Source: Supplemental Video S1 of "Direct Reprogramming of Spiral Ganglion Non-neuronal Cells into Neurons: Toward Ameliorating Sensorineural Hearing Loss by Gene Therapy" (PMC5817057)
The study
The authors take non-neuronal cells (mainly glia, with some mesenchymal cells) from the spiral ganglion of postnatal day 1 mice, transfect them in culture with the neurogenic transcription factors Ascl1 and NeuroD1, and test what this does to the cells.

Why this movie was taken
It follows a living transfected cell over time. Cells came from Tau-EGFP heterozygous mice, and the EGFP-negative (non-neuronal) fraction was sorted and cultured. From the text, the cell was probably co-transfected with Ascl1-DsRed and NeuroD1-DsRed; the file's caption does not confirm this. Left panel: transmitted-light image with DsRed (red), which marks transfected cells. Right panel: green channel, apparently Tau-EGFP, a reporter expressed in neurons. There are 37 frames; the printed clock runs from 00:00 to 18:00, probably hours:minutes, which would be about 30 min per frame. No scale bar is seen in the frames shown.

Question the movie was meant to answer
What happens, if anything, to the shape and the green reporter signal of a transfected cell during the recording?

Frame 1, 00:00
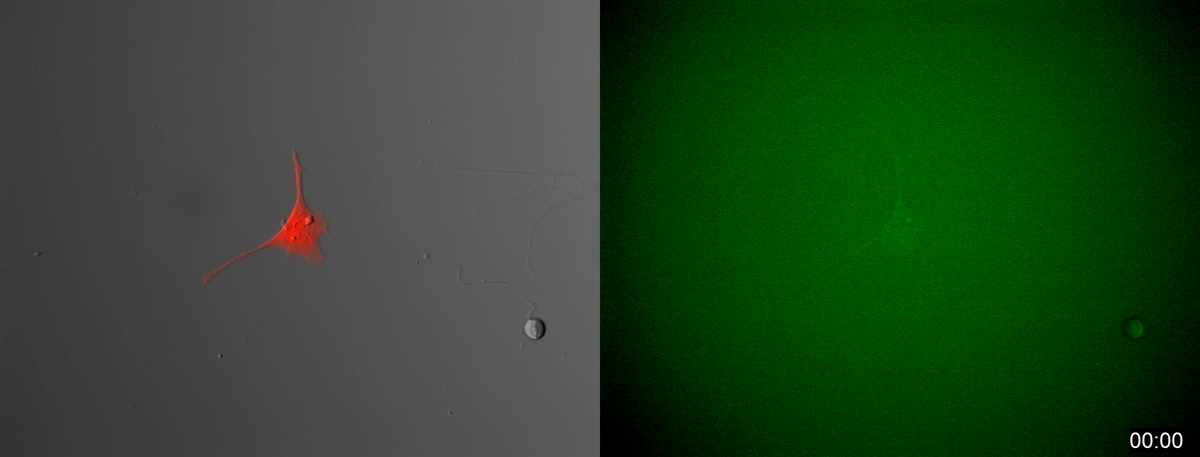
The cell being followed comes from the non-neuronal fraction of the newborn mouse spiral ganglion, the cluster of auditory neurons and glia that links hair cells to the brain. Glia there normally ensheath and support the neurons. Ascl1 and NeuroD1 are bHLH transcription factors, and in other systems Ascl1 can open silent neuronal genes while NeuroD1 drives differentiation. The test is whether they can push such a cell toward a neuronal state. Tau encodes an axonal microtubule-associated protein, so EGFP from its locus would report that a neuronal gene has switched on.

The cell already makes DsRed, so it is expressing the transfected construct, probably with both factors. Its form is still that of a spread, adherent glial or mesenchymal cell: a flat body with a broad, spiky-edged lamella on one side, probably actin-driven, and two tapering processes. Those processes alone do not make it a neuron, since cultured glia often carry them. Tau-EGFP is barely above background over the body and one process, which could mean weak early expression, autofluorescence or DsRed bleed-through. The cell has no visible neighbours in contact. The isolated round cell nearby lacks DsRed and carries a textured band across its middle that looks like a metaphase plate, so it is probably in mitosis rather than unhealthy.

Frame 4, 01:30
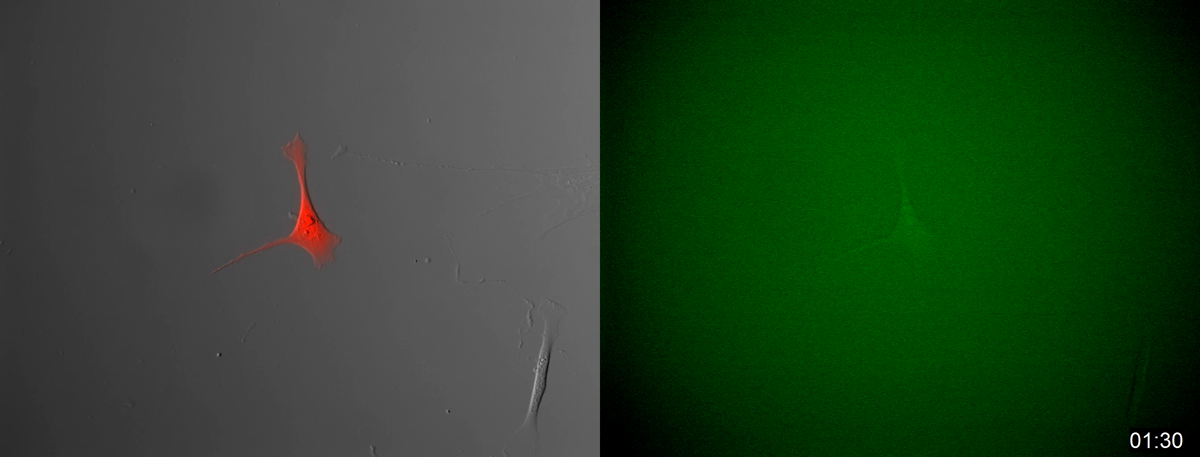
The transfected cell is remodelling its edge rather than settling into a neuronal shape. The process opposite its lamella lengthened within the first half hour, and its tip has since fanned into a ruffled, spiky lamella, probably through local actin polymerization. The body has narrowed toward that process while the broad lamella persists on the other side. The remaining process has thinned, with its tip drawn slightly inward. Opposing protrusions like these are common in motile glia, and the fan could also be an early growth cone; shape alone cannot decide. Tau-EGFP follows the body and processes a little more clearly, but the change is too small to separate from cell thickness or bleed-through.

The round DsRed-negative neighbour has gone through mitosis, becoming two round bodies by 00:30. By 01:00 a single flat, granular cell lies in their place, and by 01:30 it has drawn out into a spindle. Only one cell can be made out after 00:30, so the daughters may overlap or cytokinesis may not have finished. Either way, the DsRed-negative cells are cycling. Another DsRed-negative cell's long, thin process has advanced toward the transfected cell without touching it.

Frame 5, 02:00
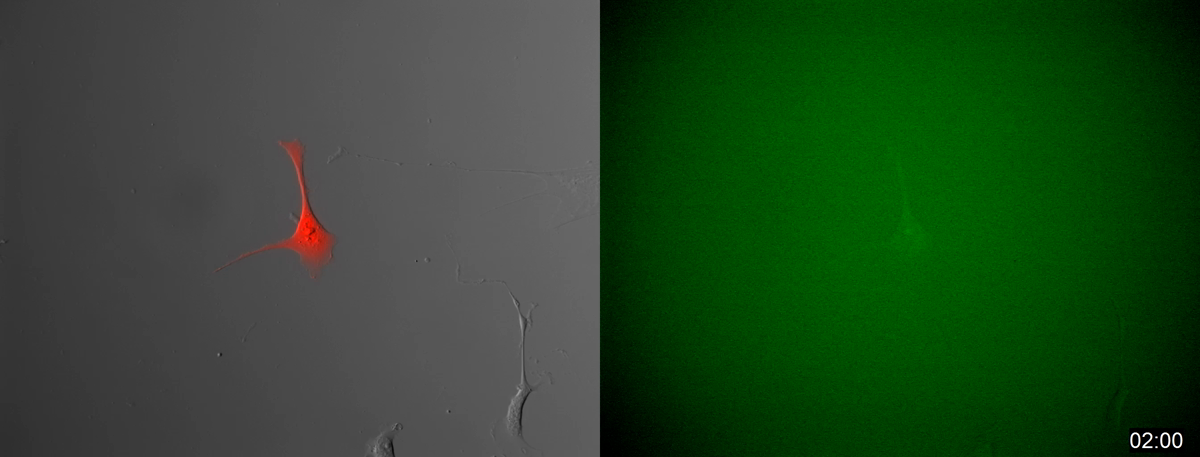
The transfected cell is still behaving like a motile, spread cell. Its body has shifted slightly toward the broad lamella, which has pushed its front further out while withdrawing along one flank. The fan on the opposite process has narrowed and pulled back a little, and the process now looks slightly thinner. This probably reflects a tug-of-war, with actin-driven protrusion and fresh adhesion at the lamella winning over the fan while myosin contraction pulls the body along. The fan's early retreat weakens the growth-cone reading without excluding it, since growth cones also pause and retract.

Tau-EGFP shows no convincing rise. A DsRed-negative cell also leaves a faint outline in that channel, so a trace this weak is not evidence of neuronal gene activation.

That DsRed-negative cell has moved its body away and become more compact, leaving a long, thin process behind. The other neighbour's process has advanced slightly, its tip still short of the transfected cell.

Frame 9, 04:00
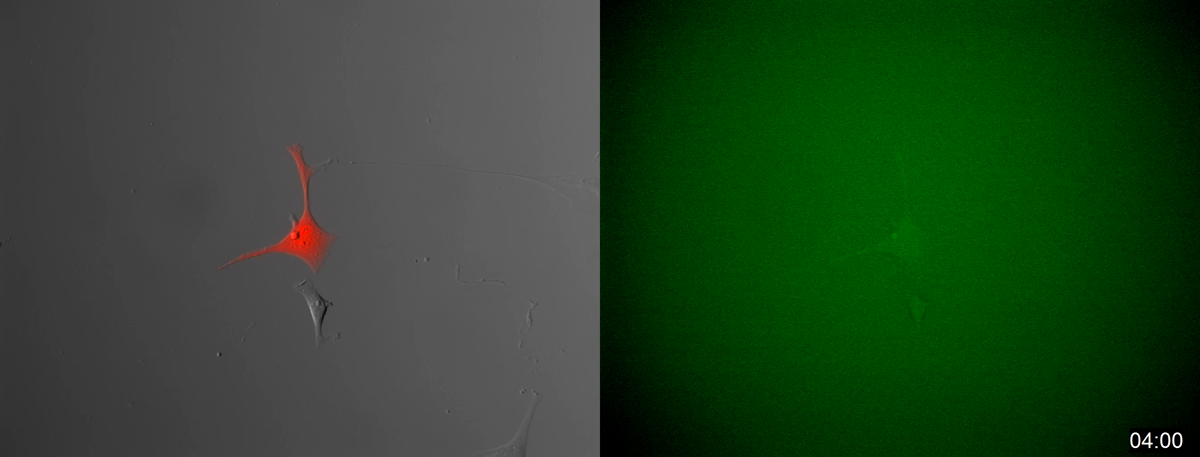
The transfected cell has reversed its earlier bias toward the broad lamella, so that lamella was not winning a lasting tug-of-war. The lamella has lost its ragged front and pulled back to smooth, concave edges between corners, as if held under tension by a few adhesions. The body has flattened and shifted slightly toward the side process, which has thickened, probably as cytoplasm moved into it. The fan on the other process has narrowed further, while a small side protrusion has grown from its shaft. The neighbour's thin process brings a beaded tip right up to that shaft at 02:30, when the shaft shows only a slight bulge. It draws back by 03:00, leaving a very fine thread toward the now clear protrusion, and meets it again by 04:00. A first brief touch could therefore have prompted the protrusion, although the slight bulge was already there.

A DsRed-negative cell has crawled in much faster, reorienting on the way, and now faces the transfected cell across a narrow gap. The transfected cell is thus comparatively stationary, though one neighbour is a weak control.

Tau-EGFP has not risen: its faint trace mirrors the flattened body and thickened process. The DsRed-negative cell appears in that channel too, but as a pale centre inside a dark rim, probably refraction of background light rather than fluorescence of its own.

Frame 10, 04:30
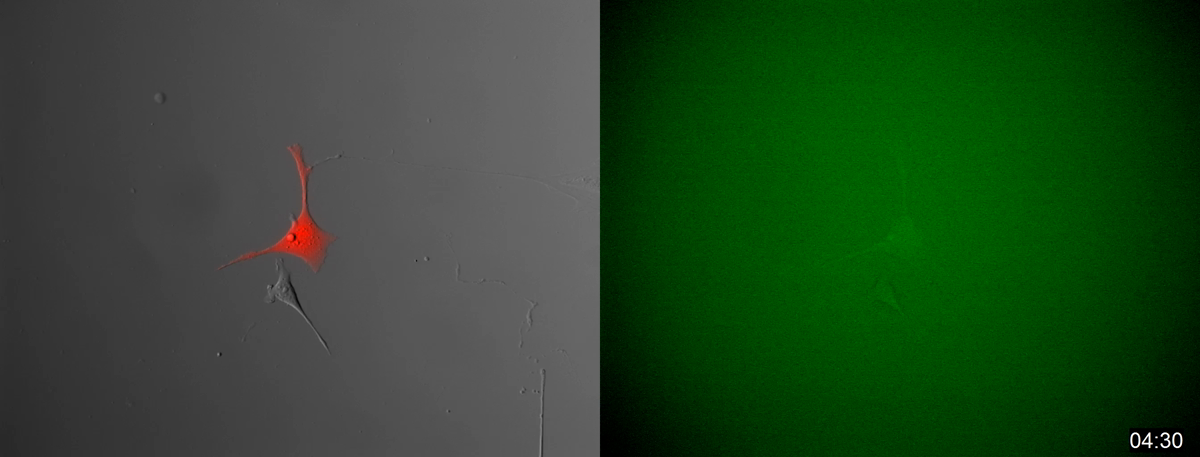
The DsRed-negative neighbour is still doing most of the travelling, while the transfected cell largely holds its place. The neighbour has swung toward the angle between the transfected cell's body and side process, nearly closing the gap. Its broad front has narrowed to a pointed tip, a ruffle or bleb has formed on its flank, and its rear now trails as a long, thin tail. It is probably repolarizing near the other cell; contact inhibition is possible, but contact is not resolved.

The transfected cell keeps its three-cornered shape, with its body slightly more compact. Its small protrusion is a short DsRed-filled stub, and the other neighbour's process now meets it as a smooth, straight strand with a bead, while the part further back has become fainter. The strand carries no visible DsRed, so it most likely belongs to the neighbour, and its straightness suggests tension across an adhesive contact.

Tau-EGFP remains a faint trace over the transfected cell, so a neuronal switch still has no support.

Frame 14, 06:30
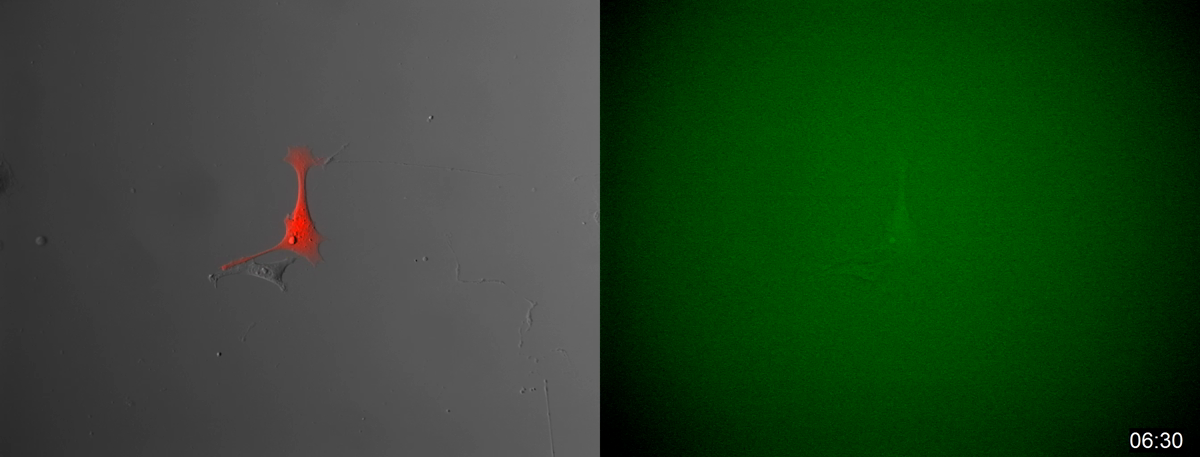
The transfected cell is repolarizing along its long process while its DsRed-negative neighbour explores and then aligns beside it. The long process's tip re-expands from 05:00 into a spiky, fan-shaped lamella, so its earlier retreat was temporary. By 06:30 the shaft has thickened at its base and the body has narrowed and stretched toward it, consistent with actin-driven spreading and cytoplasm moving in. A growth cone remains possible, but a motile glial cell could do the same. The side process has become thinner and straighter, probably under tension.

The neighbour reaches the side process at 05:00, pushes protrusions across it, then withdraws them and turns along it. Its long tail shortens by 06:00 and is gone by 06:30, probably through contractile retraction. This pattern resembles contact guidance or contact inhibition, though the movie cannot separate them.

Tau-EGFP stays near background. A small spot coincides with the round inclusion in the body, so it may be autofluorescence or an optical effect rather than neuronal gene activation.

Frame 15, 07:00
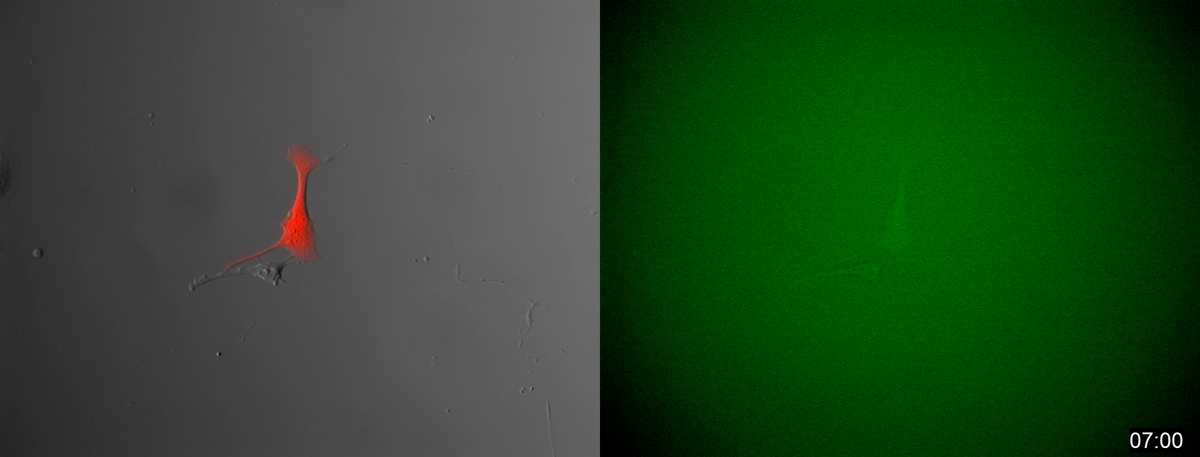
The DsRed-negative neighbour is extending ahead of itself before moving its body. Its leading process has stretched well beyond the tip of the transfected cell's side process, with a small thickened end, while its nucleus region has stayed roughly in place and its rear has rounded into short, ruffled stubs. This is probably the extension phase of stepwise migration, with body translocation still to come. Fine strands now bridge the two cells, so they probably remain adherent as they slide past each other; retraction fibres would look similar.

The transfected cell keeps its long axis. Its fan stays spread and has widened slightly toward the other neighbour's process, and the broad end of its body has tapered a little. The side process is thinner and gently bowed rather than straight, so it may be under less tension than I suggested.

Tau-EGFP has not risen. The small spot disappears as the round inclusion leaves its former place, which fits an optical or autofluorescent origin rather than reporter expression.

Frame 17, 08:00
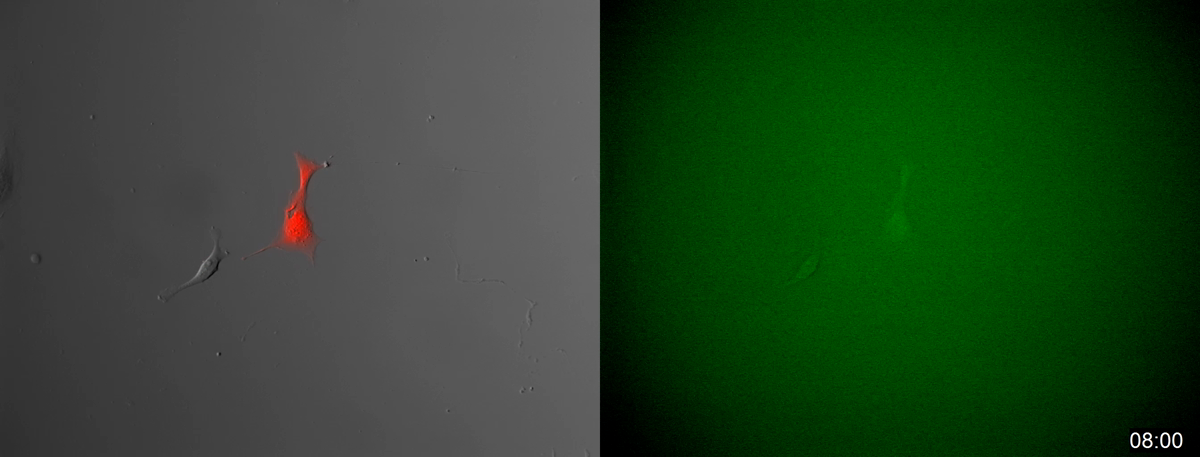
The DsRed-negative neighbour has completed the migratory step suggested earlier and separated from the transfected cell. Its body slid only a little along the side process in the first half hour, then moved past that process's tip in the second, while its leading tip advanced more modestly. This is the body translocation expected after extension, probably driven by actomyosin contraction and release of rear adhesions. It is now a smooth spindle with a second, short process at its former rear. The bridging strands are gone, so any adhesion was temporary.

The transfected cell's side process has shortened and thinned to a beaded tip, probably by retraction, perhaps aided by tugging from the departing cell. Its fan has narrowed to pointed corners, one meeting a compact knot where the other neighbour's strand has collapsed or broken. The body is rounder, with an irregular gap or vacuole-like structure at its flank.

Tau-EGFP looks slightly clearer over the body, but greater thickness could explain this, and the DsRed-negative cell is also outlined. Neuronal conversion remains unsupported.

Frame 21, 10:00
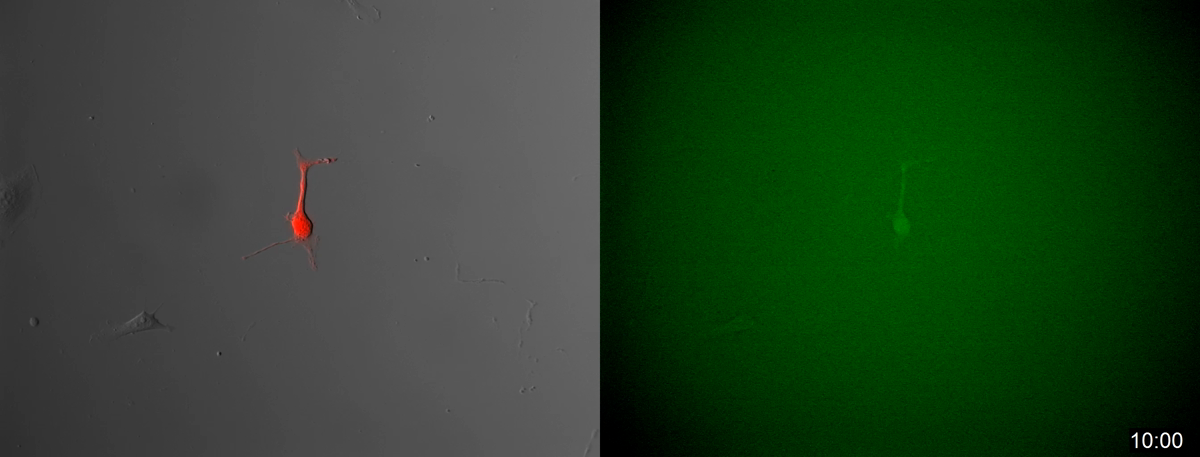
The transfected cell has taken on a much more neuron-like shape, mostly within the first half hour. By 08:30 its flat body contracts into a compact, rounded soma, the broad base withdraws to thin processes, and the fan collapses into two narrow arms on a slender shaft, so that its footprint shrinks by nearly half. The form then persists to 10:00 while the shaft thickens and one arm extends to and past the old knot, probably along the other neighbour's strand. Reduced spreading and actomyosin contraction probably drive the rounding, perhaps with microtubules supporting the shaft. A glial state could look similar: cultured Schwann cells often change from multipolar to bipolar within half an hour without added factors [PMC3522601]. Stress is another possibility.

Tau-EGFP contrast over the soma rises about 1.7-fold, but the signal summed over the whole cell does not increase. The cell is therefore concentrating fluorescence it already had as it compacts, with no sign of new reporter being made.

The DsRed-negative neighbour's separation was not final: its tapered end meets the side process at 08:30. It then pulls free, spreads into a three-cornered form and moves away, elongating again by 10:00.

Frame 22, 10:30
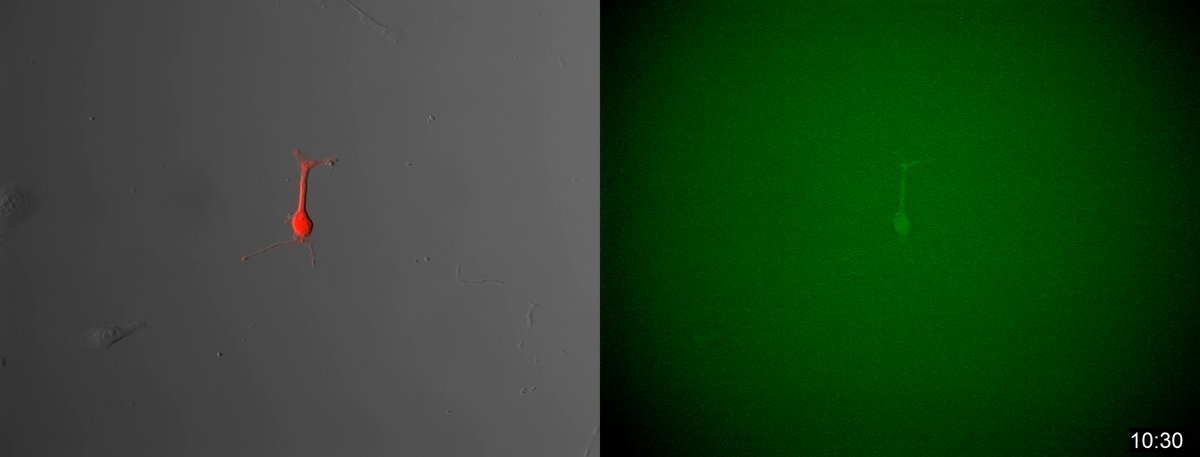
The transfected cell is holding its compact, process-bearing form and trimming some of its flat membrane. The thin sheet along the shorter basal process has withdrawn, leaving a narrow strand, while a small fringe under the soma and a ruffle on its flank persist. The soma and long shaft have barely moved. At the shaft's far end, the membrane between the two arms forms a small web, slightly wider than before. Protrusion may therefore be shifting toward that tip, with actin-driven spreading there and retraction at the base. This would suit a growth cone, but also the leading end of a bipolar glial cell.

The DsRed-negative neighbour has crawled further away, spreading a broad, thin front ahead of its nucleus and trailing a tapered rear, so it remains the more motile cell.

Tau-EGFP over the soma and shaft is no clearer than at 10:00. The neuron-like shape has thus lasted about two hours without a convincing rise in the reporter.

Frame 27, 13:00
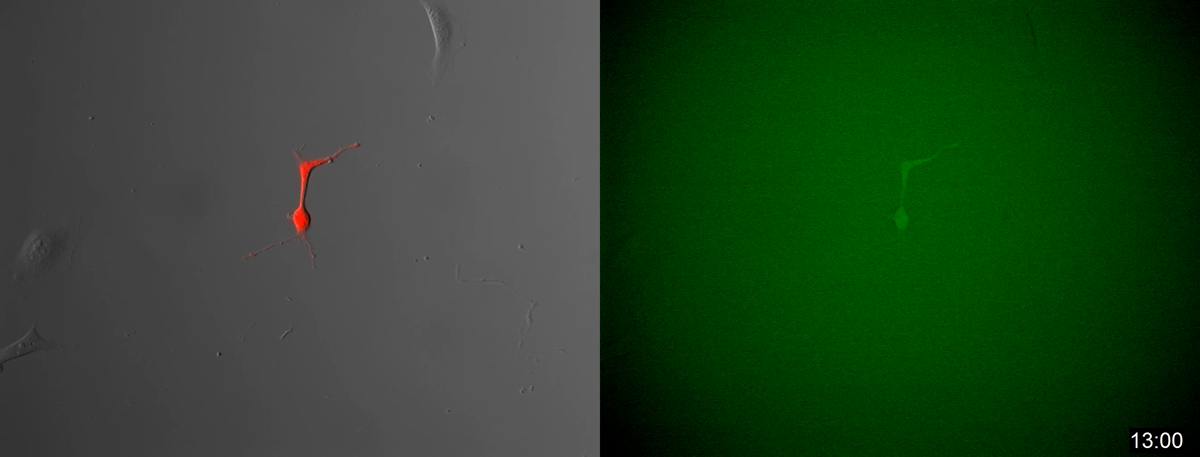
The transfected cell is favouring one arm of its forked tip, supporting the idea that protrusion is concentrating there. That arm pushes well past the old knot by 11:00, then largely holds its reach, spreads into a ruffled sheet at 12:30 and narrows again by 13:00. The other arm stays short, sprouting a spiky fringe at 11:30 that soon shrinks. By 13:00, DsRed-filled cytoplasm has thickened the fork and the base of the favoured arm, while the shaft nearest the soma has thinned. This probably reflects actin-driven exploration followed by cytoplasmic flow, perhaps with microtubules entering the winning branch. Growth cones select branches this way, but so do the leading processes of migrating glia.

The soma advances only slightly. The longer basal process thins and breaks up into beads while its tip stays in place, and a DsRed-filled bead has moved inward from that tip since 12:00. The process is therefore probably emptying toward the soma rather than retracting from an adhesion.

Tau-EGFP redistributes with the cytoplasm, clearer at the fork and weaker along the thinned shaft, without a net rise. Reporter activation remains unestablished.

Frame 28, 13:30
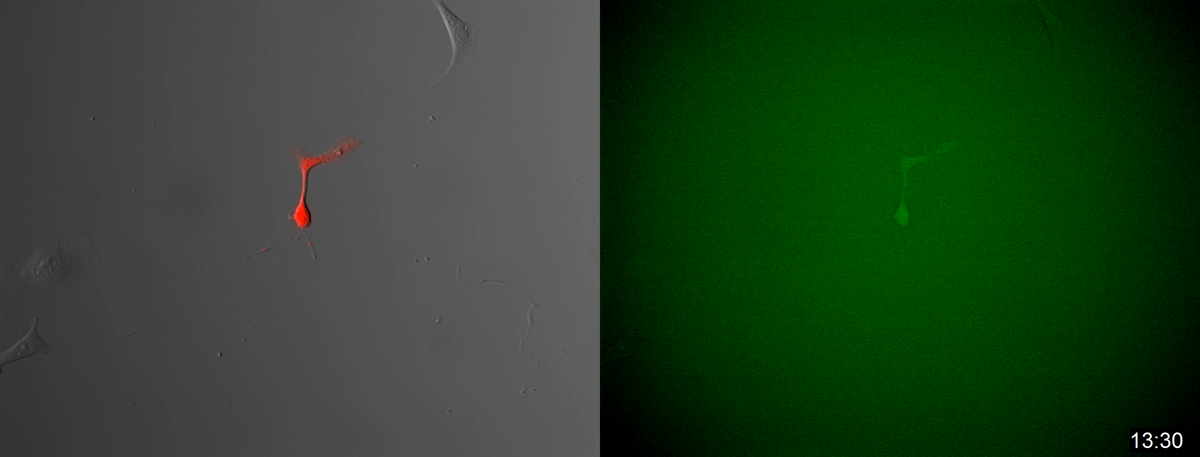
The transfected cell is now behaving more like a migrating cell: its front spreads while its rear thins. The favoured arm has opened within half an hour from a narrow strand into a broad, thin lamella around the old knot, with a fainter veil at the other branch. Its reach grows only slightly, so this is mainly sideways spreading, probably actin-driven. The knot is carried outward with the arm, so it seems attached to the cell rather than fixed to the substrate.

The soma becomes teardrop-shaped and edges toward the fork. The basal processes stay anchored at their tips while their roots thin to threads carrying DsRed beads, suggesting that cytoplasm is draining and they are becoming trailing tethers. Myosin contraction could drive this in a migrating glial cell or an immature neuron; a growth cone can widen similarly.

Tau-EGFP is fainter where the arm flattens and still clearest over the thick soma, as thickness or bleed-through would predict, so reporter activation remains unsupported.

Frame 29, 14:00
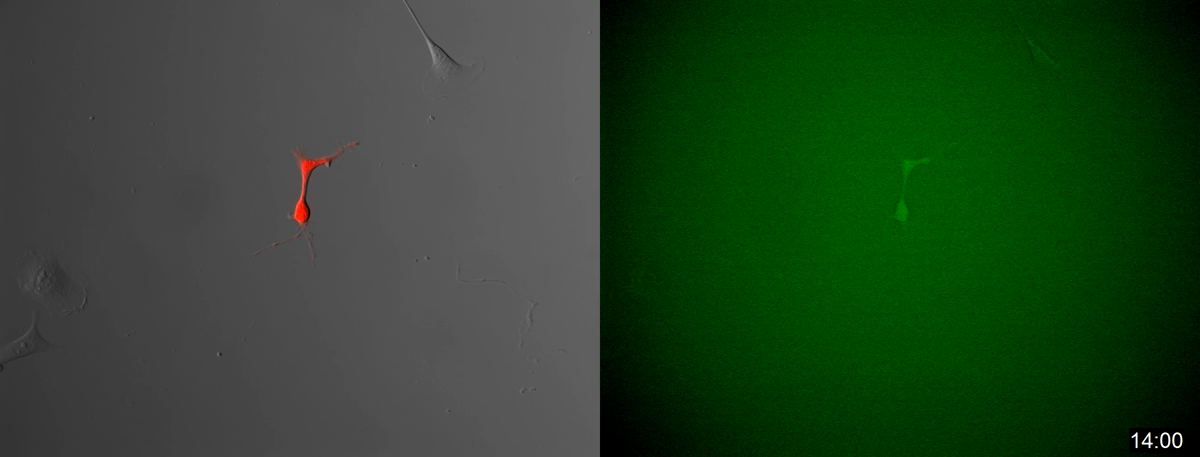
The transfected cell has withdrawn the lamella it had just spread, so the favoured arm is still cycling between exploring and retracting. The arm has narrowed back to a spiky strand whose tip keeps nearly the same reach, while its base and the fork have filled with DsRed-bearing cytoplasm. What appears to be the old knot has moved back toward the fork, supporting its attachment to the cell; actin retrograde flow or membrane retraction could carry it. The other branch's veil has become a small spiky brush, so that branch is not yet eliminated.

The soma edges slightly further toward the fork, and the longer basal process's tip pulls inward. Its strand now looks more continuous, so draining was not a simple one-way process. Slow forward traction remains likely, in a migrating glial cell or an immature neuron.

Tau-EGFP follows the thickened fork and fades along the thinned outer arm, with no clear net rise. The incoming DsRed-negative cell, advancing with a broad front and a long tail, is faintly outlined too.

